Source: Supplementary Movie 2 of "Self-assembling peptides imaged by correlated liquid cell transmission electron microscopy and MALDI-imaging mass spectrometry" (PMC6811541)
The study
The authors image short synthetic peptides in water by liquid cell transmission electron microscopy (LCTEM), then use mass spectrometry on the same chips to test whether the peptides are still intact. No cells are filmed.

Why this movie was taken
It belongs to the high electron flux experiments, meant to damage the peptide on purpose. The sample is KLDL, a linear self-assembling peptide, at 0.5 mg/mL, sealed between two chips with 50 nm thick silicon nitride windows (200 × 50 µm). The reported flux is 26.6 electrons per Å2 per s, with 30 min of continuous imaging. In this part the beam is slowly relocated to surrounding regions of the liquid cell, so the field of view shifts. Single panel, greyscale, no stain or fluorescent marker; darker means higher contrast in transmission. Scale bar 1 µm. The camera ran continuously with 0.5–1 s exposures; no clock is printed and the playback speed is not stated. The caption gives only the movie number, so the conditions are taken from the text.

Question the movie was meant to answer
What is seen in regions of the liquid cell newly brought under the beam, and does it change with irradiation?

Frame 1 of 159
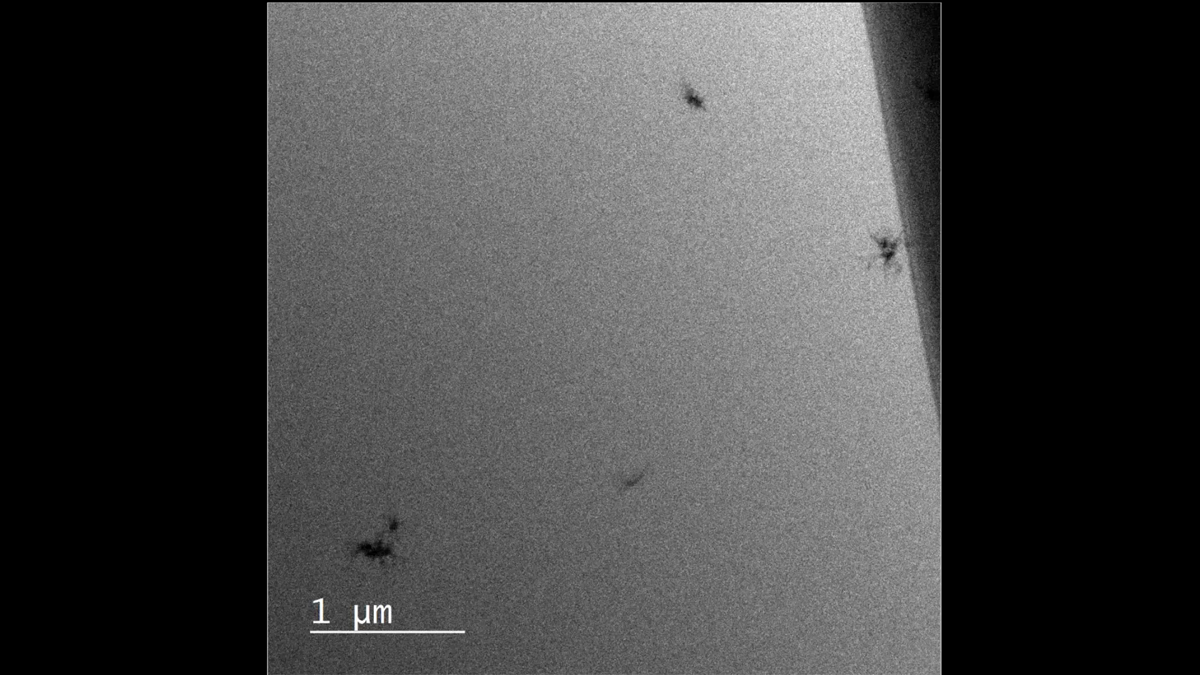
KLDL peptides in water, sealed between two silicon nitride membranes, are already present alongside a few compact aggregates. In other work, KLDL-type peptides alternate charged lysine and aspartate with leucine, and (KLDL)3 forms nanofibres (PMC7493663). Leucine side chains are thought to bury themselves away from water, opposite charges to pair, and backbones to hydrogen-bond into stacked β-sheets. Single peptides are far too small and weakly scattering to see here, so only larger assemblies can stand out from the water.

The experiment adds a harsh reactant. At this flux, electrons split water into hydroxyl radicals, hydrated electrons and hydrogen, which can cleave or crosslink peptides, while direct hits break bonds too. Moving the beam tests whether material in fresh regions already looks altered, since radicals and products can diffuse.

Now the liquid holds sparse, ragged clusters about 150–300 nm across, some with spiky projections, and one faint, short sliver. Their irregular outlines suggest clumped material rather than a network of long fibres. They are probably peptide-derived, but salt, contaminants or beam-made deposits could look similar. One frame cannot say when they formed, and the same clusters are in view at the end of the paper's Supplementary Movie 1, so this first region has probably been irradiated already. The liquid looks brighter beside the dark window edge, probably because the membranes bulge and the water layer is thinner there. No gas bubble is evident.

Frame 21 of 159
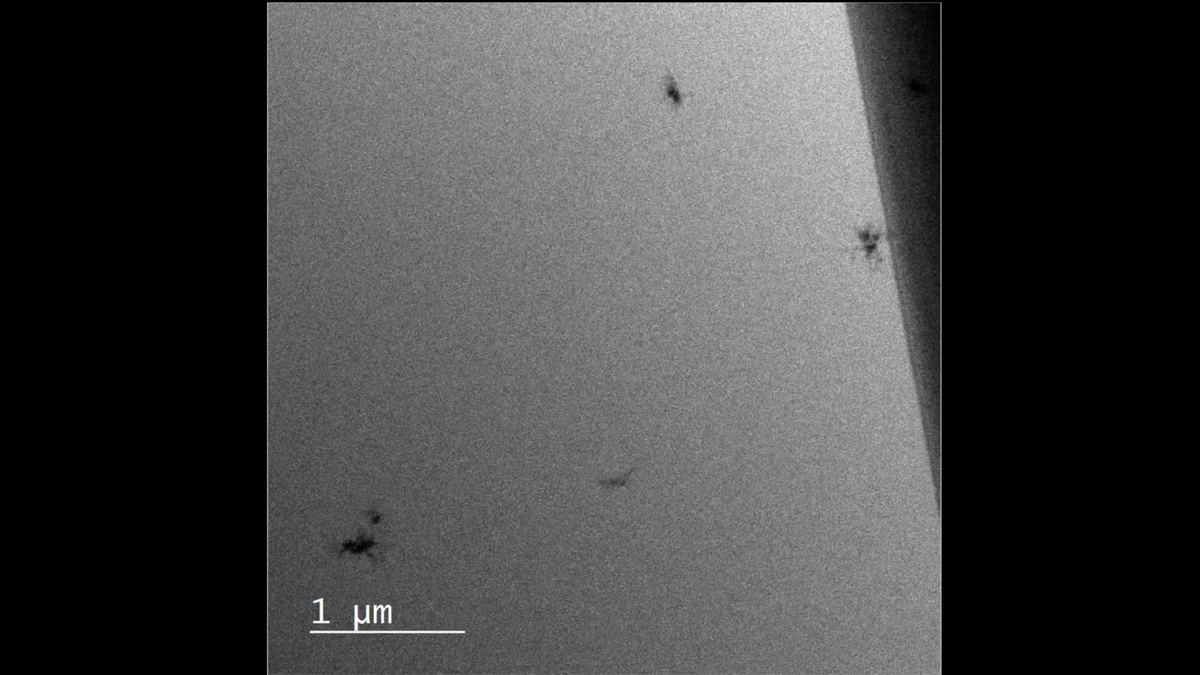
The aggregates behave as though anchored to a membrane, each flexing about its attachment point rather than diffusing through the water. The cluster farther from the window edge turns from oblique to more upright by frame 8 and largely holds that pose, while the faint sliver flattens and then becomes kinked. Meanwhile their spacing hardly changes. A free particle of about 200 nm in bulk water would wander a few micrometres in a second, so adhesion to silicon nitride is likely, perhaps through positively charged lysines on a negatively charged surface. Thermal jostling could drive the flexing, though beam charging or local flow could too, and these differing motions cannot come from the field shift alone.

Near the end, every cluster and the window edge move together as the beam is relocated, bringing a dark spot over the chip frame further into view. No cluster clearly grows, dissolves or nucleates, so visible radiation damage is not yet evident; bond breakage within the peptides would be invisible here.

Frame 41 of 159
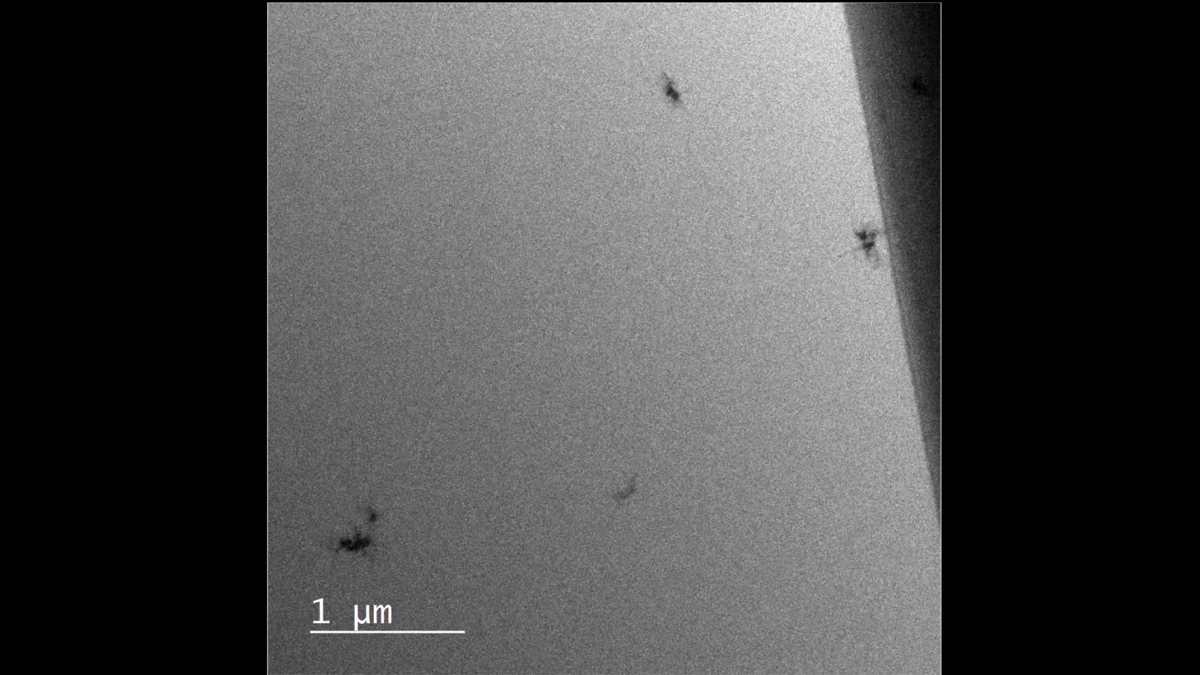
The clusters now look like dense cores with flexible fibrils radiating from them, held in place while their free ends sample different poses. Beside the window edge, the cluster's lobed core keeps its arrangement as a thin projection into the liquid appears, fades and reappears at a more oblique angle. This refines my first reading of simple clumps: short fibre bundles are plausible, as expected of a β-sheet-forming peptide, although shape alone cannot identify KLDL.

The faint sliver tilts, flattens and tilts again, ending steep and hooked, while its end nearer the window edge moves much less than the other. Such back-and-forth motion suits thermal rocking about a tether better than steady flow, though fluctuating beam charging remains possible. Its shorter final projection probably reflects bending or tilting out of the plane rather than loss of material.

The field scarcely shifts, and no core clearly grows, breaks up or detaches, so further exposure has caused no obvious structural damage.

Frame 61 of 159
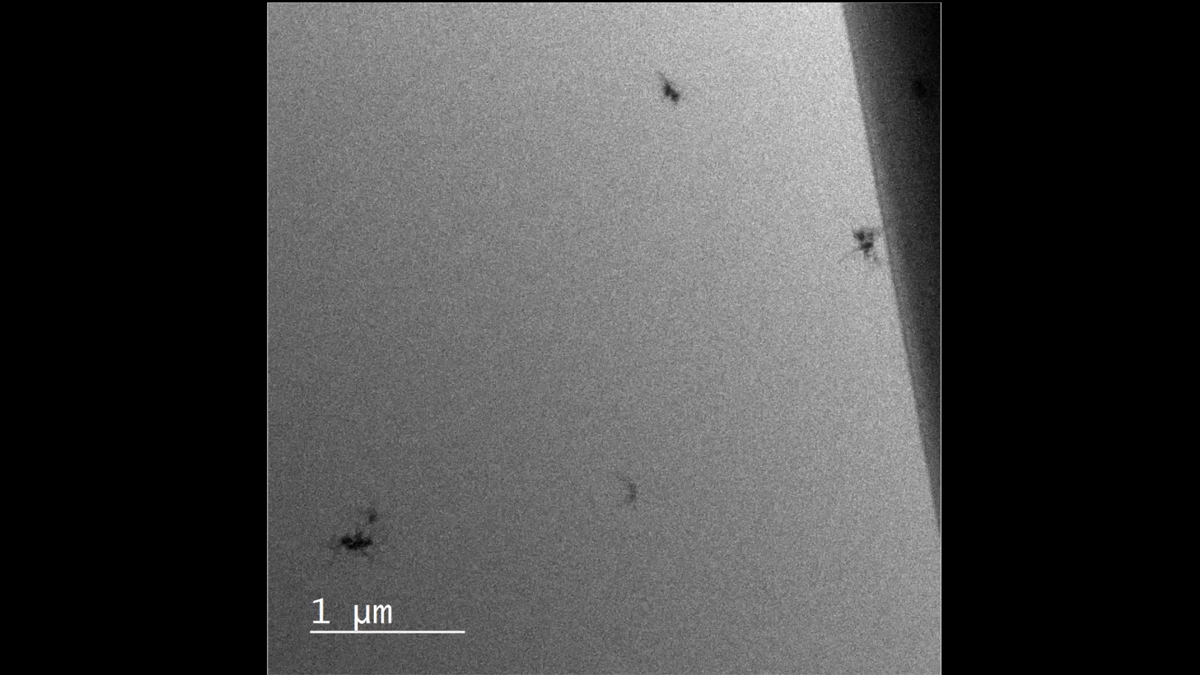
The faint sliver bends or rolls over while staying tethered, showing that it is not simply a rigid rod rocking about a fixed point. It stays hooked through frame 52, then by frame 53 has become an arc bowed toward the window edge, and it ends with its free part pointing away from its earlier direction. The images for frames 48–52 and 53–58 are each essentially one repeated exposure, so this switch falls between two consecutive distinct views and its speed is unknown. Well-ordered β-sheet fibrils in other systems are often stiff over micrometres, so such strong bending along about 200 nm would suggest a thin, loosely packed assembly. Alternatively, a permanently curved one may have rotated about its long axis; a two-dimensional projection cannot separate these.

The lobed cluster beside the window edge keeps its core, and its thin projection looks fainter only in the single exposure repeated through frames 48–52, then is back at nearly the same place. That suggests a passing tilt or image noise rather than fibril loss and regrowth.

The other cores persist without clear growth or dissolution. Because the field stays nearly fixed, this stretch tests continued exposure rather than a fresh region.

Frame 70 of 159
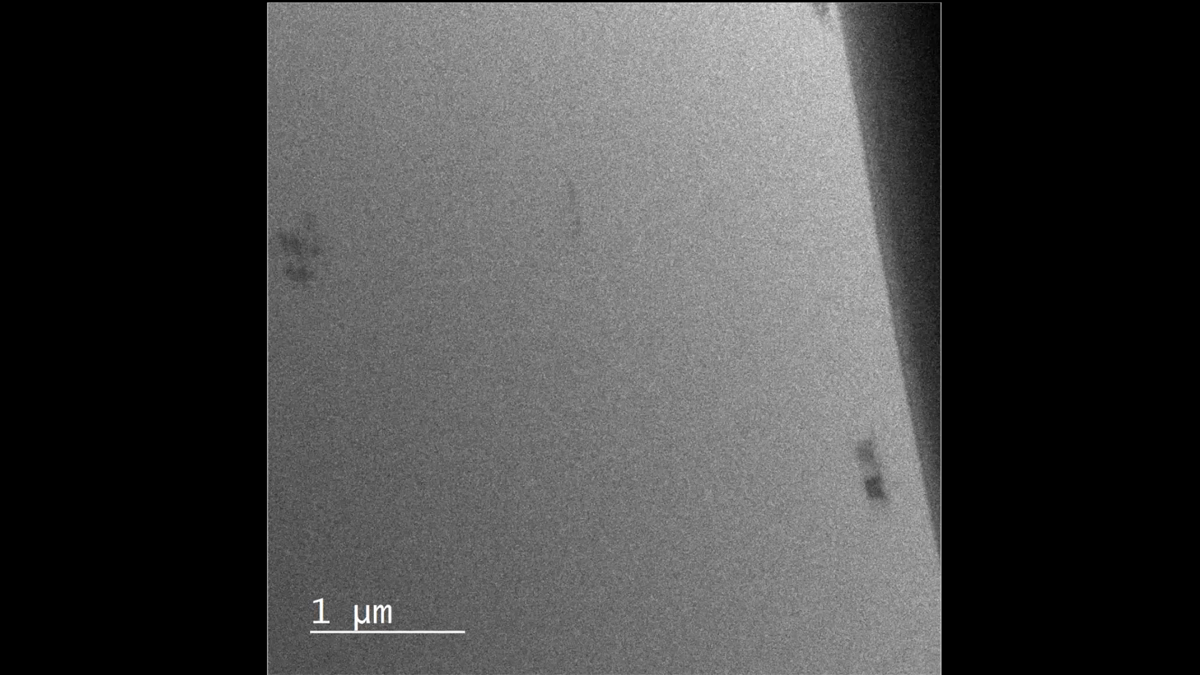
Another KLDL-like aggregate, dense and roughly 200 nm across, comes into view beside the window edge as the beam moves along it from frame 65. By frame 69 it is compact with short projections, much like the earlier clusters. It is already assembled on arrival, so prolonged viewing was not needed to make it. It could be a pre-existing β-sheet assembly, but reactive water products can diffuse these few micrometres, and the beam may extend beyond the field, so this is not a pristine control.

The older clusters keep their spacing as they are carried along, supporting adhesion to the membrane. The lobed cluster still bears fibrils in frames 65 and 69, while the sliver keeps bending about its tether. In frame 70, the paired cores and apparently lengthened sliver are displaced double exposures from relocation, not splitting or growth. No structural damage is evident.

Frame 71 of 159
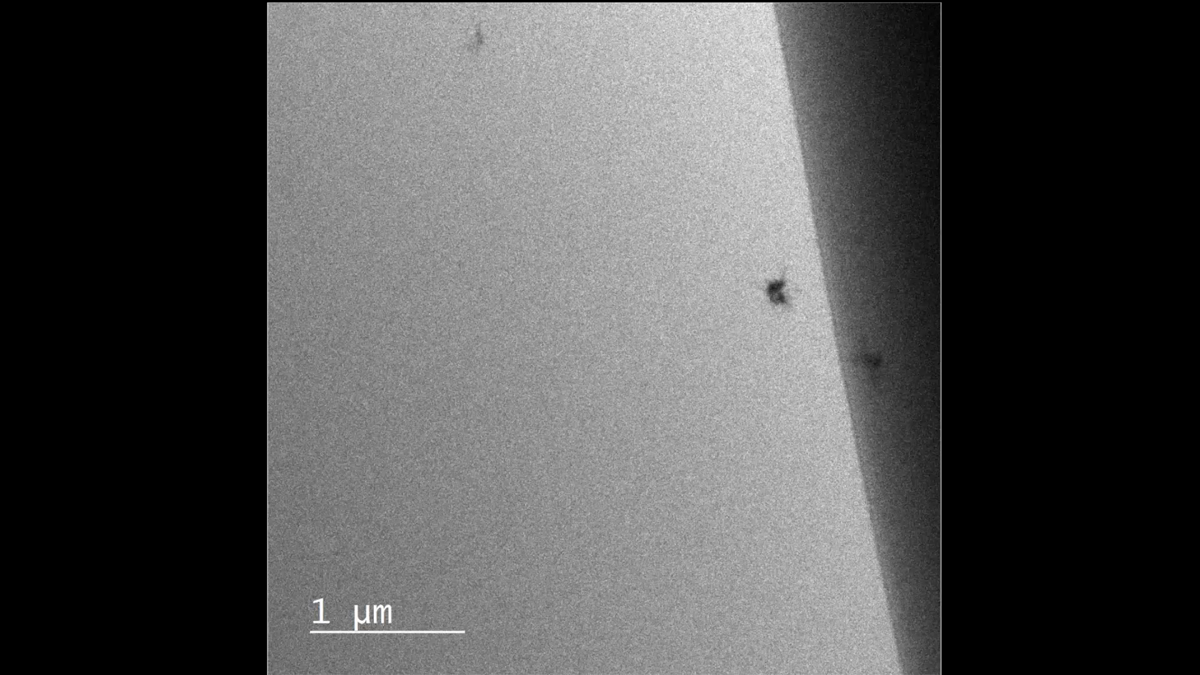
The compact KLDL-like aggregate that arrived in frames 65–69 stays intact and attached as the beam is moved by roughly 1.3 µm between these two frames. Now sharp, it has a single core with two dense lobes and fine fibrils radiating from it, which supports reading the paired cores in frame 70 as a double exposure. Its spacing from the sliver and its distance from the window edge, about 0.3 µm, match frame 69, as expected if both adhere to the membrane. The sliver is now short and upright with a faint fork, probably another bent or tilted pose, though a branched fibril bundle is possible.

The first lobed cluster, which hugged the window edge, and the large cluster far from the edge have simply left the field, so the two-lobed aggregate is a second, separate assembly. The hazy spot over the chip frame beside it is also new to the field, perhaps similar material blurred by scattering in silicon. Liquid entering along the window shows no further aggregate, so assemblies remain sparse, with no visible sign of beam-induced deposition or dissolution.

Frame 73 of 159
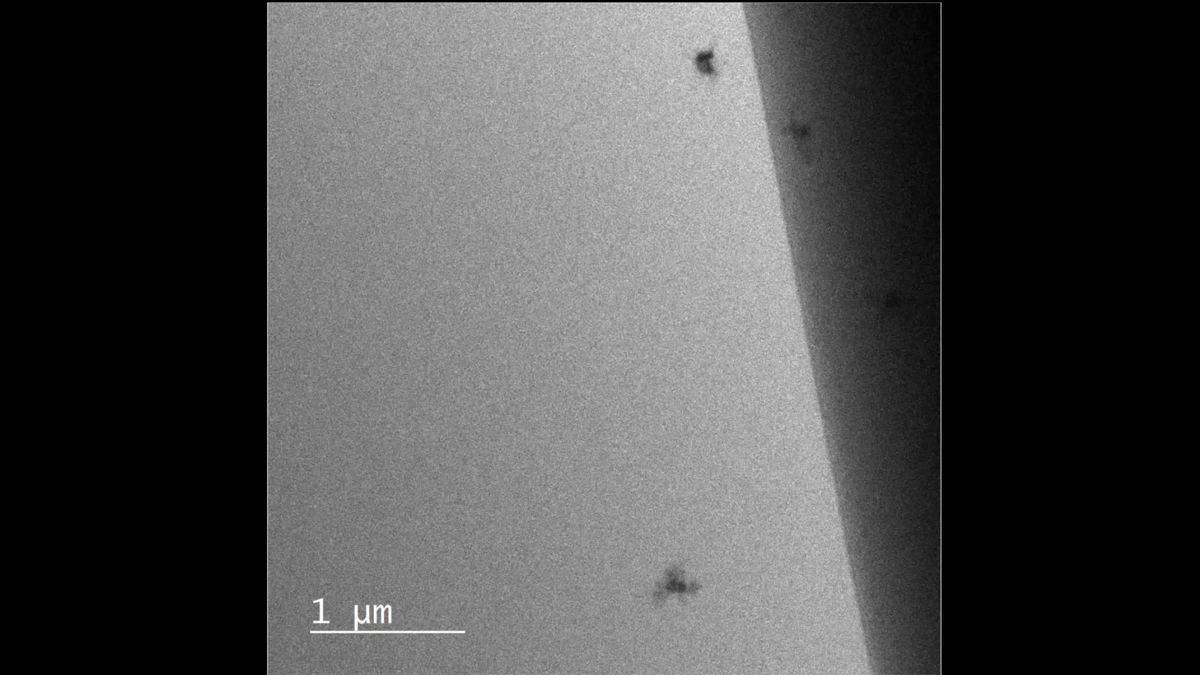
More KLDL-like material lies further along the same window, already assembled when the beam reaches it. Between frames 72 and 73 the beam moves about 1.5 µm, bringing in a loose, three-armed cluster roughly 300 nm across. Its arms spread from a less dense core than that of the lobed aggregate, perhaps because fewer fibrils are packed together or because it lies at a different tilt. Having just arrived, it cannot show whether its open form reflects radiation damage or ordinary variation in assembly.

The lobed aggregate and the hazy spot beside it keep their spacing from each other and from the window edge, again indicating adhesion. The aggregate's thin projection lengthens in frame 72 and is short in frame 73, consistent with continued flexing.

A second, fainter spot appears deeper over the chip frame. Similar aggregates probably stick there too, losing contrast as the silicon thickens. No cluster visibly grows or dissolves.

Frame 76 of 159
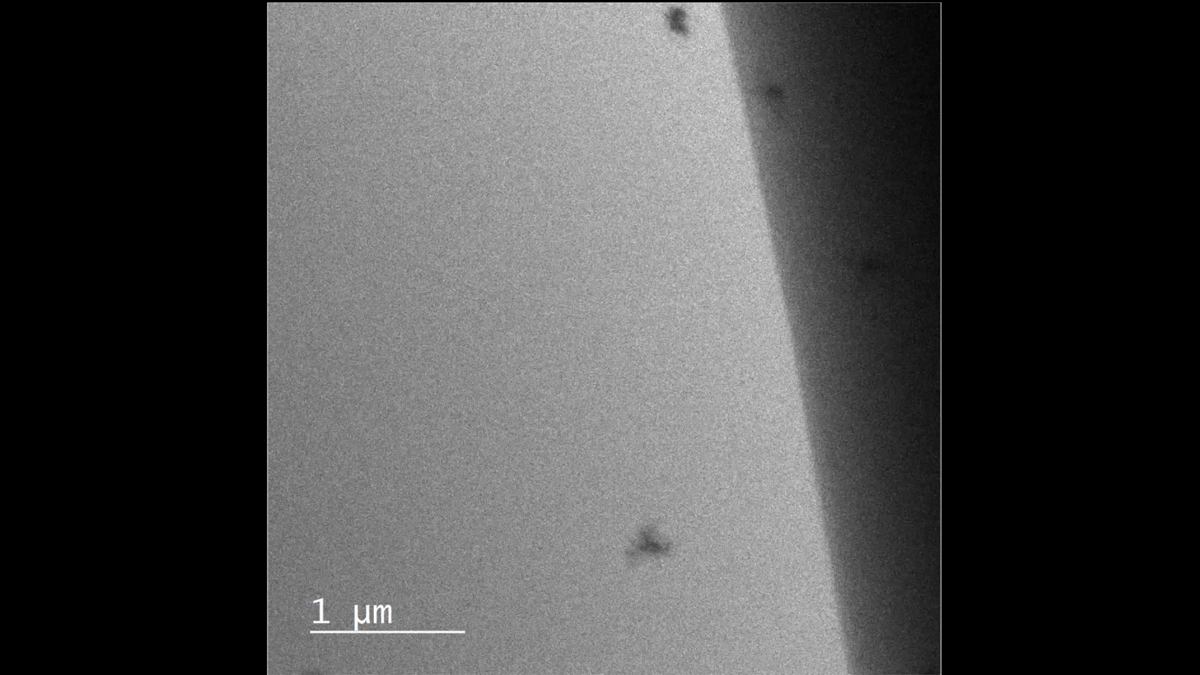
The three-armed KLDL-like aggregate keeps its open form through its first few frames under the beam, with all three arms still spreading from the same loose core. That makes its openness more likely a feature of how this cluster assembled or is tilted than a rapid collapse or unravelling in progress, though damage before it came into view remains possible. The lobed aggregate shows fine projections in frames 74 and 75 and looks smoother and more elongated in frame 76, but that frame may be slightly smeared by relocation, so fibril loss cannot be inferred.

Both aggregates and the two spots over the chip frame shift together by about 0.3 µm, mostly between frames 75 and 76, with their spacing nearly unchanged, so adhesion holds in this region too. Another dark feature just enters the liquid far from the window edge; it is probably another aggregate, but too little is visible to tell. No cluster clearly grows, dissolves or detaches.

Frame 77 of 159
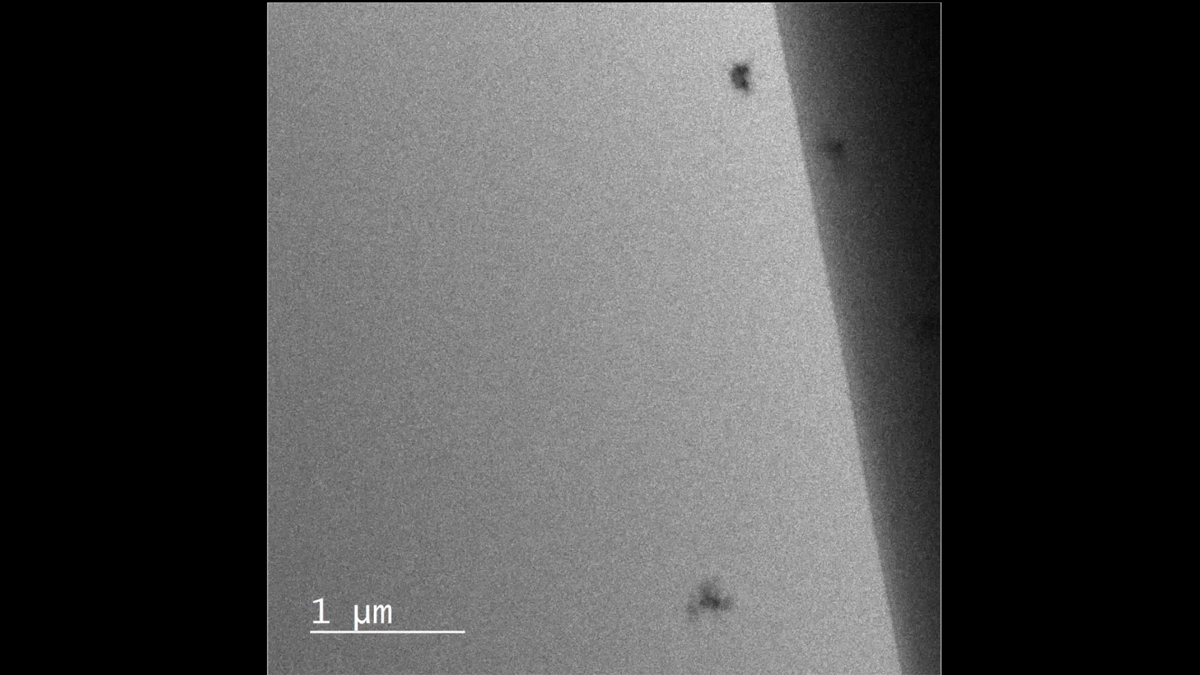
The KLDL-like aggregates stay stuck to the chip as the beam reverses and moves back about 0.55 µm in this single step. The lobed and three-armed clusters shift together with the window edge, and their separation of roughly 3.4 µm holds to within a few tens of nanometres, about what a change in pose could produce. Loose particles this size would probably have drifted apart.

The lobed cluster again shows a notched, two-part core, so its smoother outline in frame 76 was probably smear or a passing pose rather than loss of fibrils. The three-armed cluster looks slightly looser, with the arm farthest from the window edge appearing as a faint patch joined weakly to the core. That could be flexing or tilt, and one frame cannot establish that it is fragmenting.

Nearly all the liquid now in view was already imaged in frames 71–75, so this step revisits exposed ground rather than opening a fresh region, and no new aggregate has appeared there in the meantime. The dark feature glimpsed in frame 76 has left the field and remains unidentified.

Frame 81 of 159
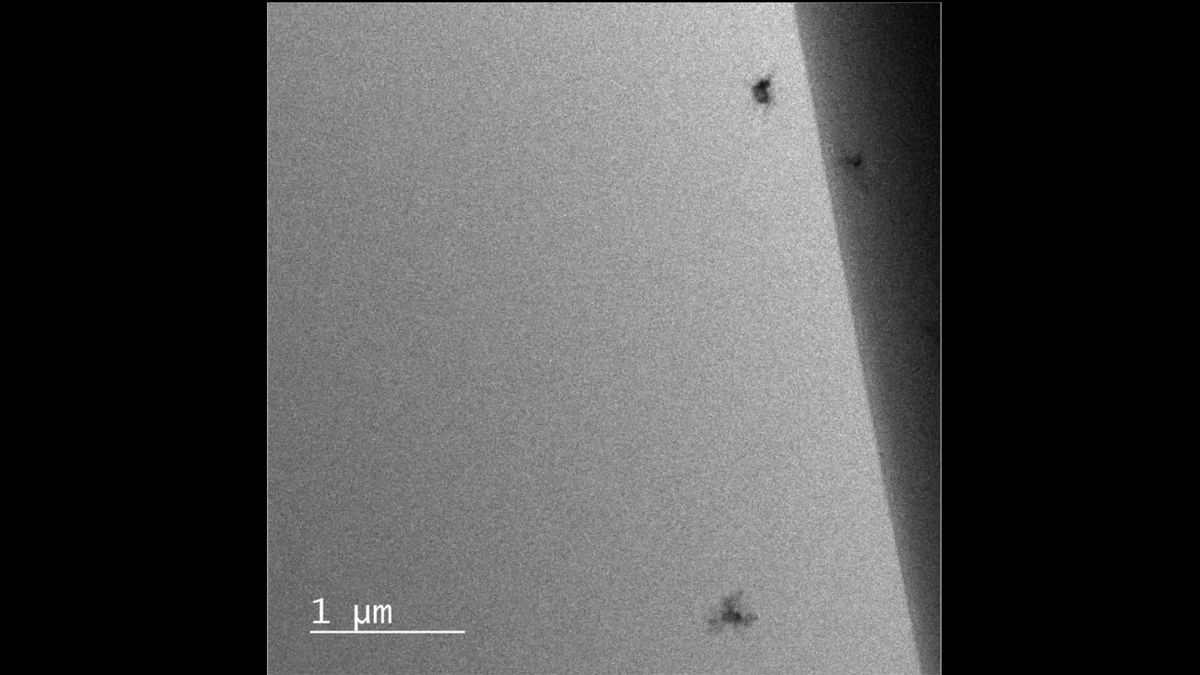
The KLDL-like aggregates keep their architecture under continued exposure while their outer fibrils go on flexing. Fine hairs splay from the lobed core in frame 78; by frames 80 and 81 a thin projection extends from its far end, but the two-part core barely changes. That pattern suits a compact, well-bound centre with a looser fringe moved by thermal jostling.

The three-armed cluster again shows all three arms joined to its core, so the weak junction I noted in frame 77 was probably tilt or slight smear from the move rather than fragmentation. The spot over the chip frame now resolves into a small dense core with faint projections toward the window, strengthening the guess that it is a similar aggregate blurred by silicon.

All three shift together by about 0.17 µm, mostly between frames 77 and 78, and keep their spacing, so they remain adhered. No visible growth, dissolution or shedding occurs, although broken bonds inside intact-looking assemblies would go unseen.

